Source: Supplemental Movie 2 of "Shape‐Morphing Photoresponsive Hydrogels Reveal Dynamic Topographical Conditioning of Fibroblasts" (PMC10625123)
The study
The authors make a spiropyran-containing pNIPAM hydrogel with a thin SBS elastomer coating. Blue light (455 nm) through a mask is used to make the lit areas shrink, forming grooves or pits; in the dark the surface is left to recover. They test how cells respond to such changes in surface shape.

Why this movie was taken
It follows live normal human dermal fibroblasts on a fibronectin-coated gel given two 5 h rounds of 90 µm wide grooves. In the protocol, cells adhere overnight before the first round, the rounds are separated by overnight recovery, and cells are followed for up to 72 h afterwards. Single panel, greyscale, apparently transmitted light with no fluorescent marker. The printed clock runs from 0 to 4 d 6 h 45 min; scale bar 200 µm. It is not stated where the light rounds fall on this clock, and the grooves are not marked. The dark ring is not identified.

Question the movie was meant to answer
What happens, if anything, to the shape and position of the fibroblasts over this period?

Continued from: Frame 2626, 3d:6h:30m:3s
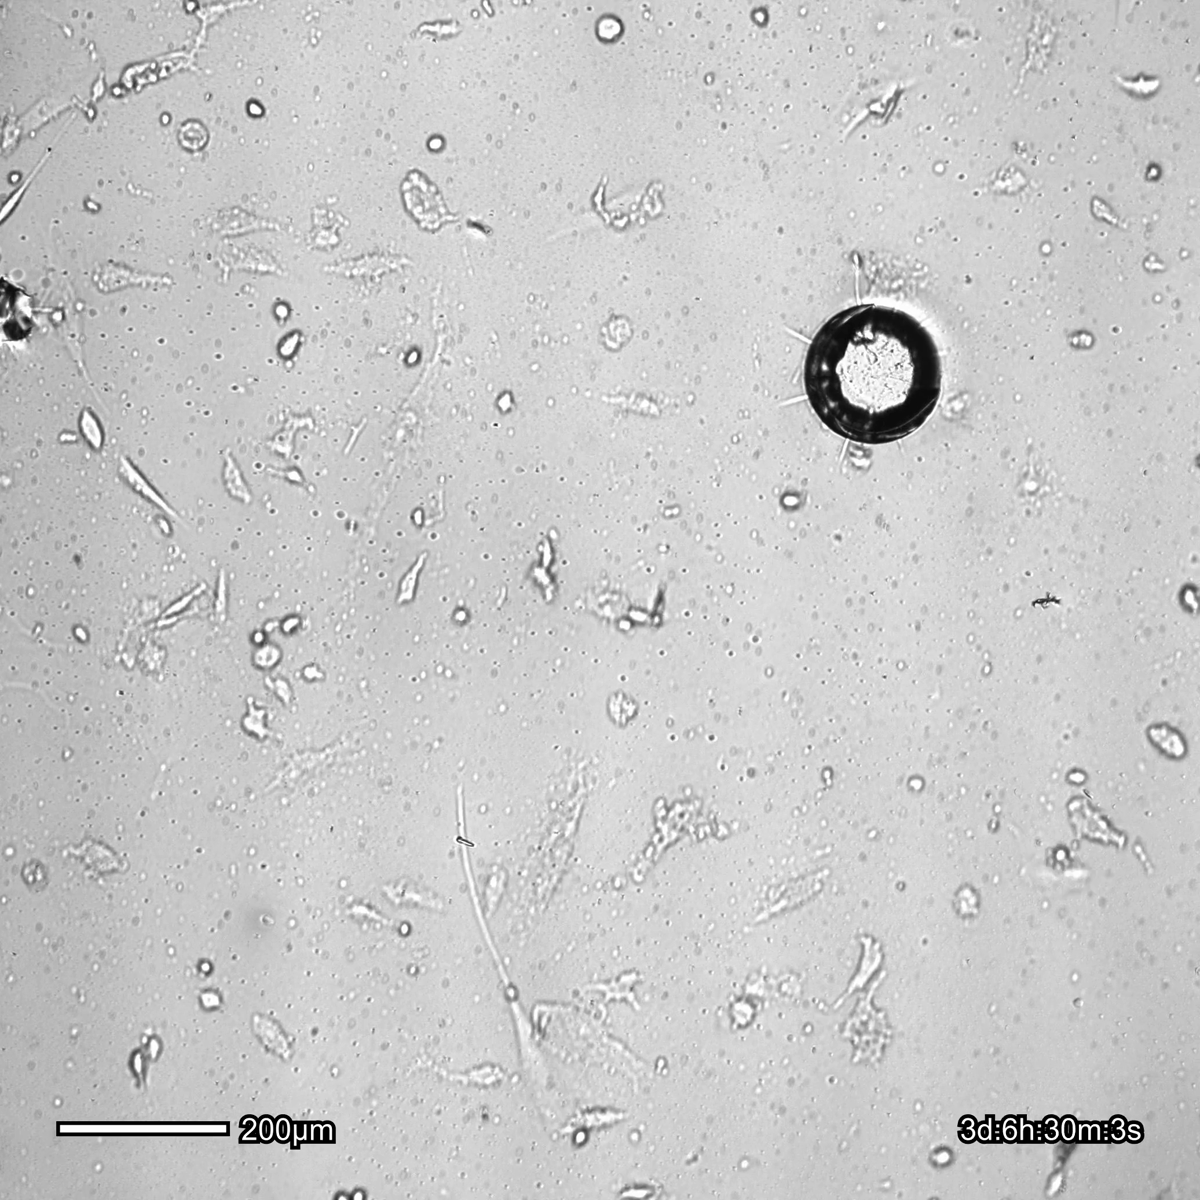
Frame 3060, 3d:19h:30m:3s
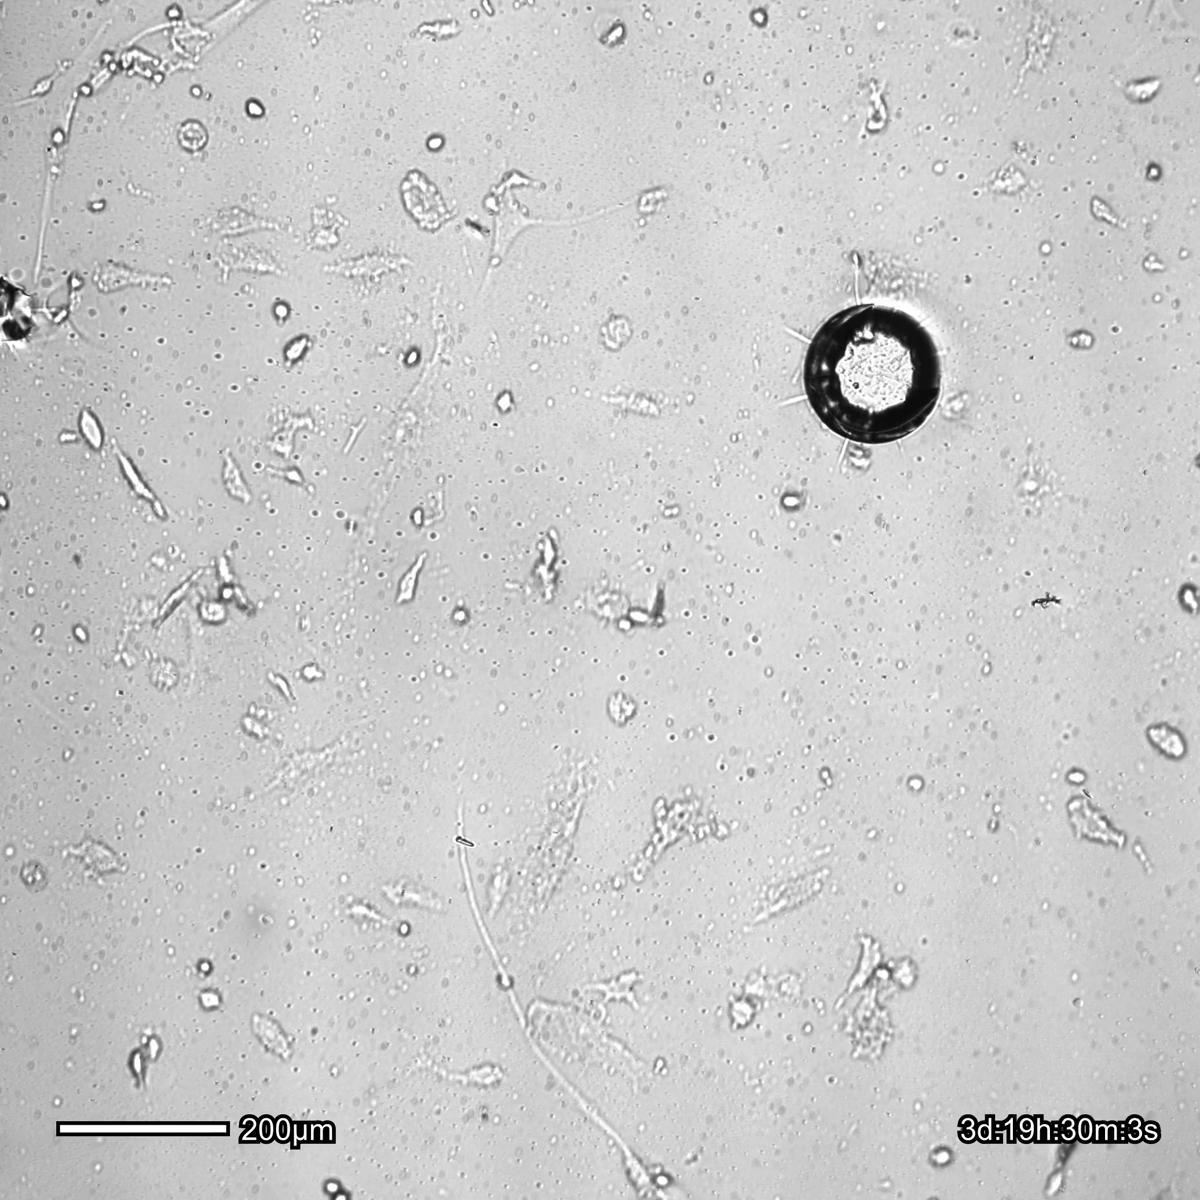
Several crawlers now haul cells that had stayed put. The faint slender cell near the branched cell at the right carries off the sphere that rounded there in the first hours. By about 10 h 15 min it has reached a granular cell and pulled it loose as well, and by about 17–19 h all three arrive beside the spindle and granular pair, some 250 µm away. Live cells rarely give way so easily, so the cargo was probably dead or weakly attached.

The long fibroblast's front reaches a granular cell with a dark-rimmed body, turns both round and takes them about 100 µm toward the lower edge. Its tail tip has hardly moved, so it stretches from roughly 420 to over 500 µm; rear adhesions probably now resist myosin pull. The round body stays on the held tail.

In the upper field, the motile cell moves about 130 µm with an angular body at its front, its tail still fixed to a granular body behind, again with late rear release. At the upper left, a slender chain about 250 µm long reaches the aggregate by 17 h 30 min. Near the left spindles, round bodies are drawn about 65 µm toward slender cells, probably by traction.

Most other cells remain fixed, and headings differ, so groove guidance is unsupported.

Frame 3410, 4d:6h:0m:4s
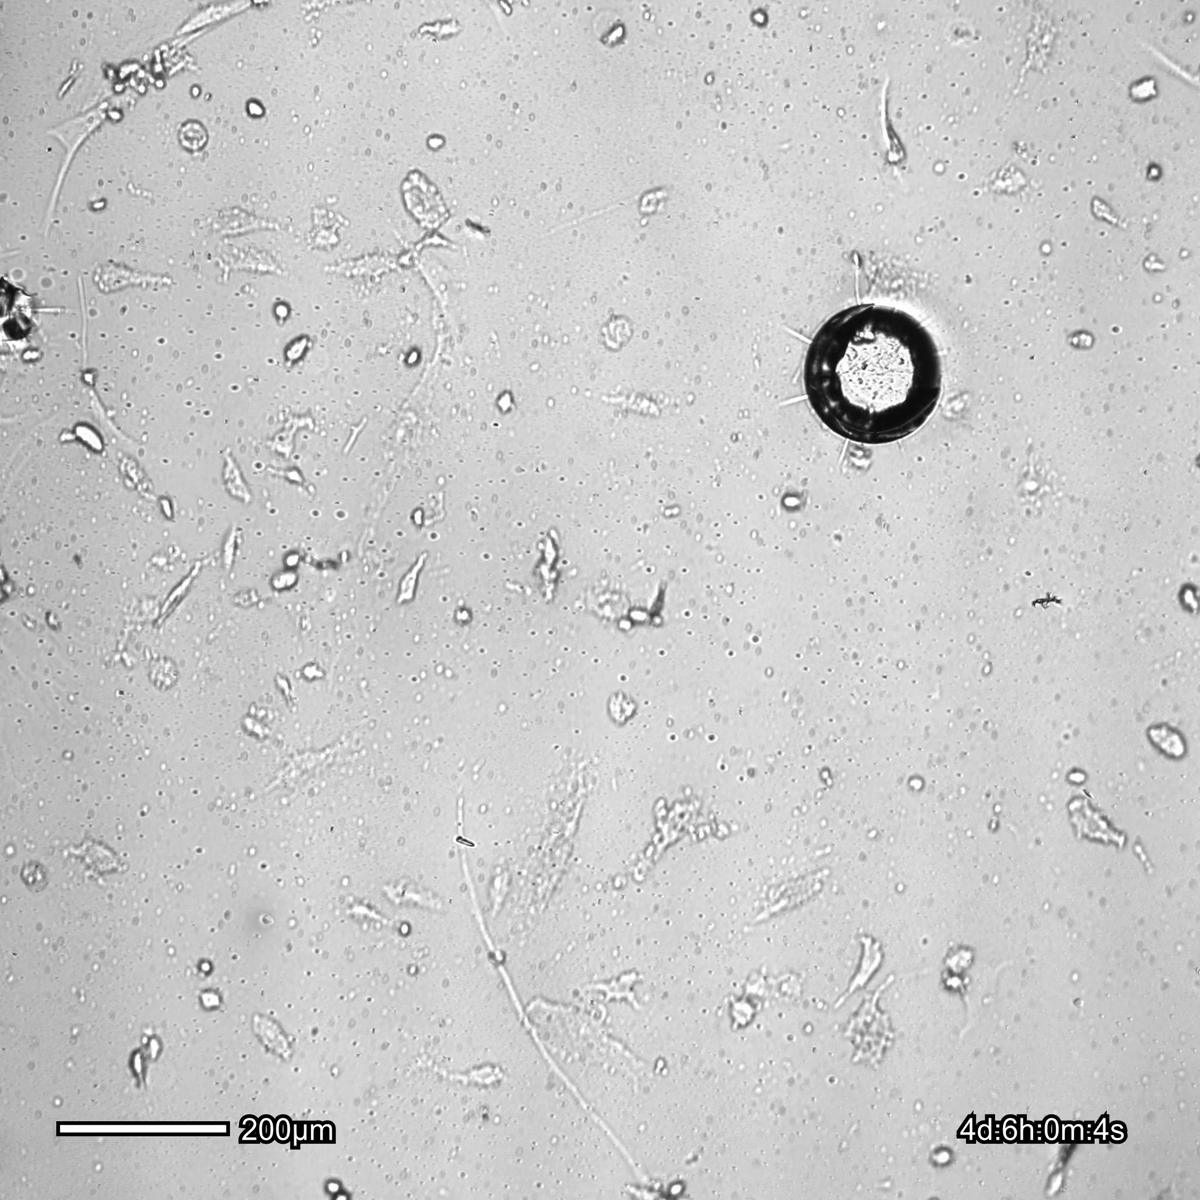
The motile fibroblasts make and break contacts, often leaving material behind. The upper-field cell crawls about 100 µm, still carrying an angular body, to settle between two granular neighbours by about 4 d 2 h 30 min, then reaches downward along a pale, flattened cell. A faint strand remains on the granular body it trailed, so the tail probably snapped or thinned to a retraction fibre once that body held.

At the left edge, a slender cell reaches down from near the dark debris toward the spindle below. A round body shifts roughly 120 µm along its path after 23 h, suggesting transport. That spindle shortens, leaving a small body at one end, then turns granular by 6 h.

The lower-right cell and the cells it hauled move about 80 µm away from the spindle and granular pair, so that contact was temporary. Left of centre, bodies are drawn about 85 µm away from the spindles.

The very long fibroblast keeps its tail anchored as its thick front leaves the field. The round body slips about 30 µm back along it, toward the rear, so it is loosely held on the cell or its tail.

Most cells remain fixed and headings differ, leaving groove guidance unsupported.

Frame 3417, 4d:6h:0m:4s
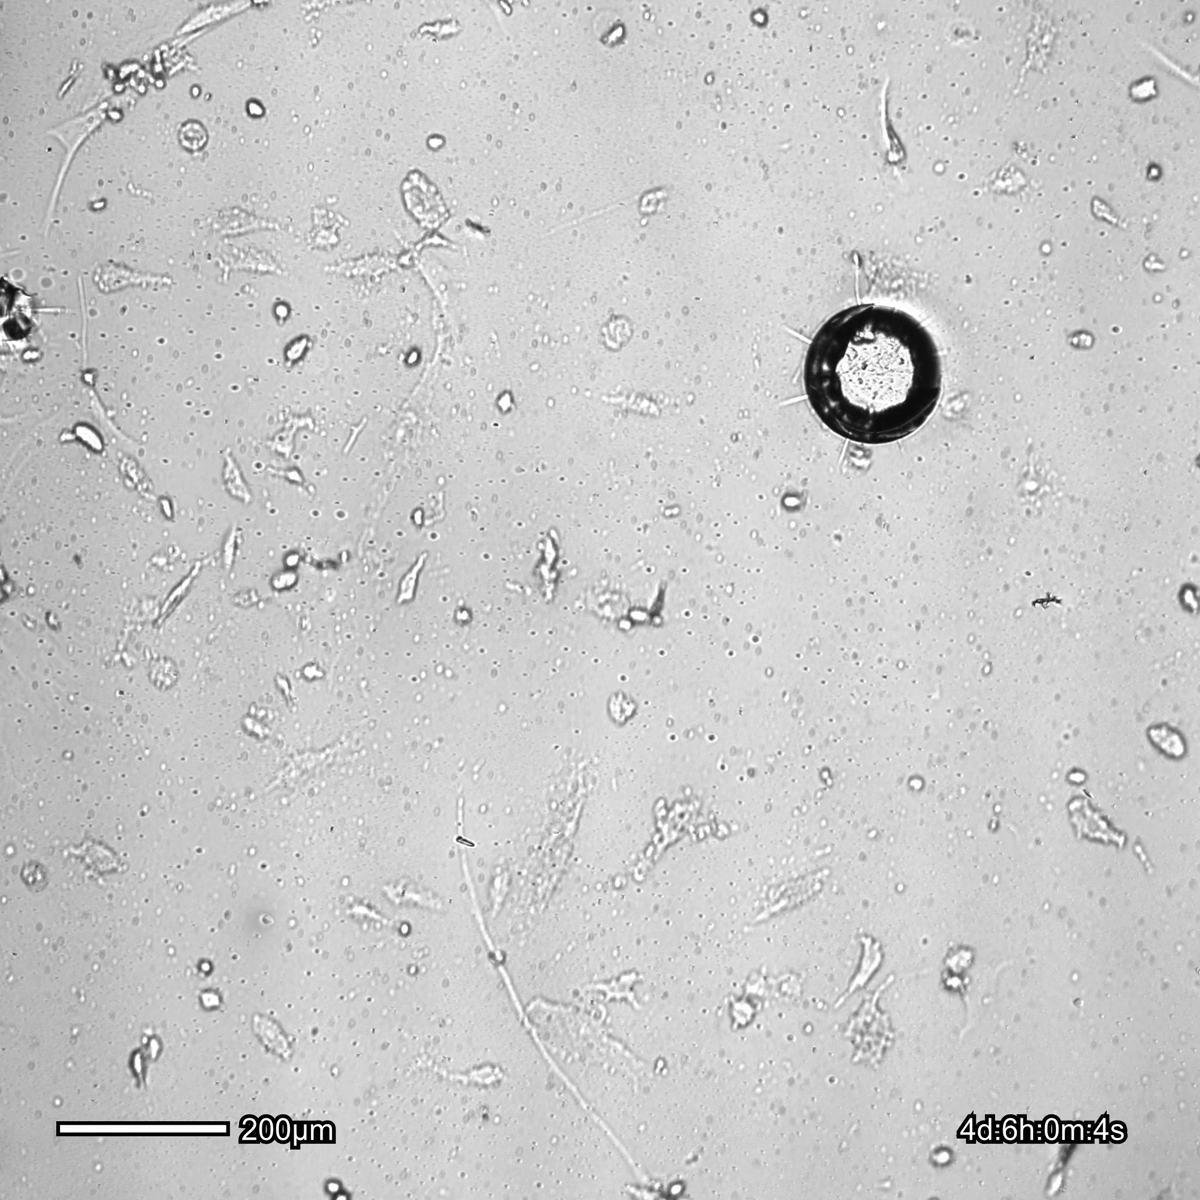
The fibroblasts show no change here because no biological time has passed: the clock still reads 4 d 6 h 0 min, and every cell keeps the same outline, place and contacts. The very long fibroblast's tail, the round body on it and the upper-field cell between its granular neighbours are all exactly where they were. This stillness comes from a repeated image and says nothing about how stable the adhesions are or whether the fixed granular cells are alive.

The state reached therefore stands as before: a few motile cells stretched between anchorages, a majority fixed in place, and mixed long axes that give no support for groove guidance.

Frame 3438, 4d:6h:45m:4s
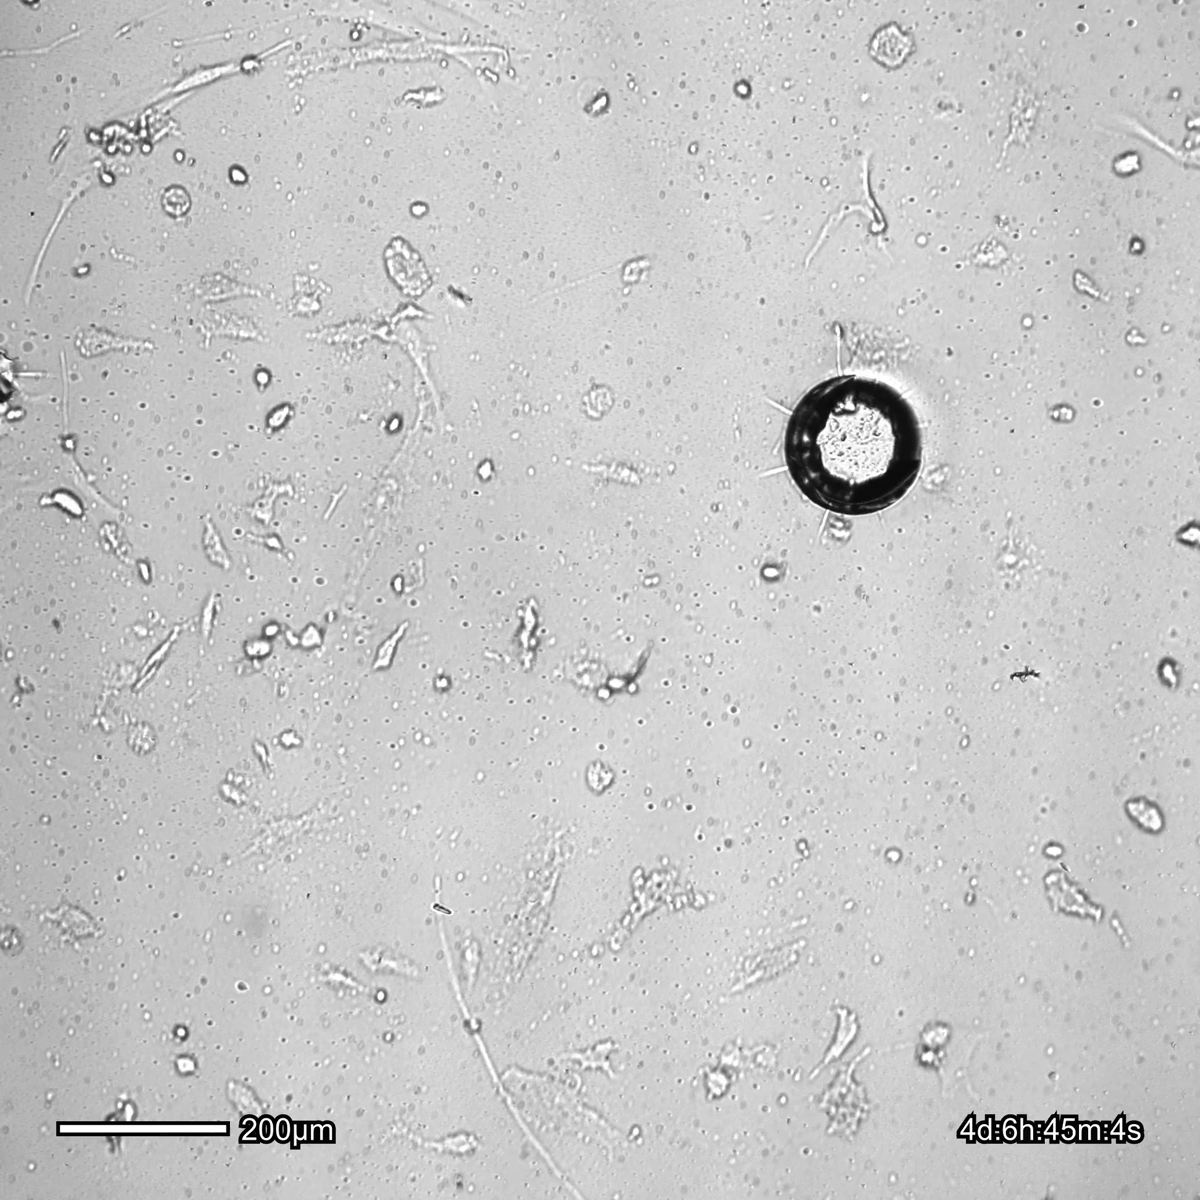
In this last interval a few fibroblasts still remodel quickly while most stay put. Above the dark ring, a motile cell shows a curved second arm roughly 100 µm long by 6 h 30 min, though none was visible at 6 h 15 min. By 6 h 45 min the arm's free end has swung about 70 µm while its base stays on the cell. This is too fast for actin-driven growth and unlike an anchored protrusion, so it is probably a loose process or strand settling onto the film, perhaps disturbed when the whole field jumped. Left of the central cluster, a dark, stretched strand draws into a compact bright body by 6 h 30 min, probably through release and myosin contraction. At the upper-left aggregate, a cell loses its side corner and becomes a simple spindle.

The long fibroblast's visible tail and round body hold after correction for the whole-field shift of roughly 85 µm. That shift reveals slender cells lying roughly parallel near the upper edge, a local arrangement that contact with neighbours could explain.

Overall, individual cells crawl, stretch, contract and drag neighbours, but with grooves and light rounds unmarked, this movie neither demonstrates nor excludes groove guidance.

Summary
The fibroblasts grip fibronectin through adhesions, probably extend by actin assembly and probably shorten by myosin contraction; none of these molecules is labelled. At 0 h they are sparse and variously oriented. By 3 h one cell in the central cluster and one at the lower right have rounded; neither respreads, and both probably die. By 18 h 30 min a few crawlers stand out from a majority that has hardly changed. One smooth cell rounds by 18 h 30 min and respreads by 20 h 45 min, so rounding can be reversible.

The crawlers then dislodge fixed neighbours. From 18 h one turns, gathers and tows two still bodies, drops them and moves on to the central cluster. There a process-bearing cell almost 400 µm long forms by 2 d 3 h, exchanges anchorages by 2 d 7 h 30 min and drags a granular cell about 140 µm by 2 d 20 h 30 min. It exceeds 500 µm by 3 d 19 h 30 min, its front advancing while its tail holds. About half of the bodies present at 5 h 45 min are still recognisable in place at 4 d 6 h. I saw no confirmed division.

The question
This movie answers the question partly. It clearly shows that individual fibroblasts elongate, contract, round, respread and crawl over hundreds of micrometres, while many barely change or move only when pulled; compare 0 h, 2 d 3 h 30 min, 3 d 6 h 15 min and 4 d 6 h 45 min, allowing for field drift. Common orientation never rises steadily: it stays between about 0.03 and 0.31, where 1 is fully parallel, close to what random axes give for so few cells. Slender cells lie roughly parallel near the upper edge at 4 d 6 h 45 min, but contact with neighbours could explain this. With grooves and light rounds unmarked and no flat or unlit control (the one-round movie is denser, lasts about 9 h and has none either), the movie cannot show whether the relief caused, guided or failed to influence these changes.

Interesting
1. Many spread cells keep recognisable outlines for over four days. They could be arrested, dead but attached, or remnants. Several gave way when a crawler pulled, but one smooth spindle turned granular and became smooth again, so looks do not settle it. The stillness is certain, its cause is not. Viability dye, EdU and actin imaging, with unlit controls, would test this.

2. The long fibroblast's front advances far while its tail stays anchored, suggesting strong rear adhesions or weak rear contractility. I am confident of the stretching, less so of the mechanism. Paxillin and myosin imaging with traction measurements, then mild myosin inhibition or activation, would test it.

3. Motile cells collect still neighbours. It happens right of centre from 18 h, in the upper field from about 2 d 0 h, and at the lower right after 3 d 6 h 30 min, where a crawler carries off the cell that had rounded by 3 h, adds a granular cell and takes both some 250 µm. At about 3 d 2 h the long fibroblast also peels a spread neighbour's corner. I am confident of the hauling, but not of whether the cargo is dead or is engulfed. Membrane labels, annexin V, a pH-sensitive engulfment dye and traction measurements would distinguish simple dragging from clearance.

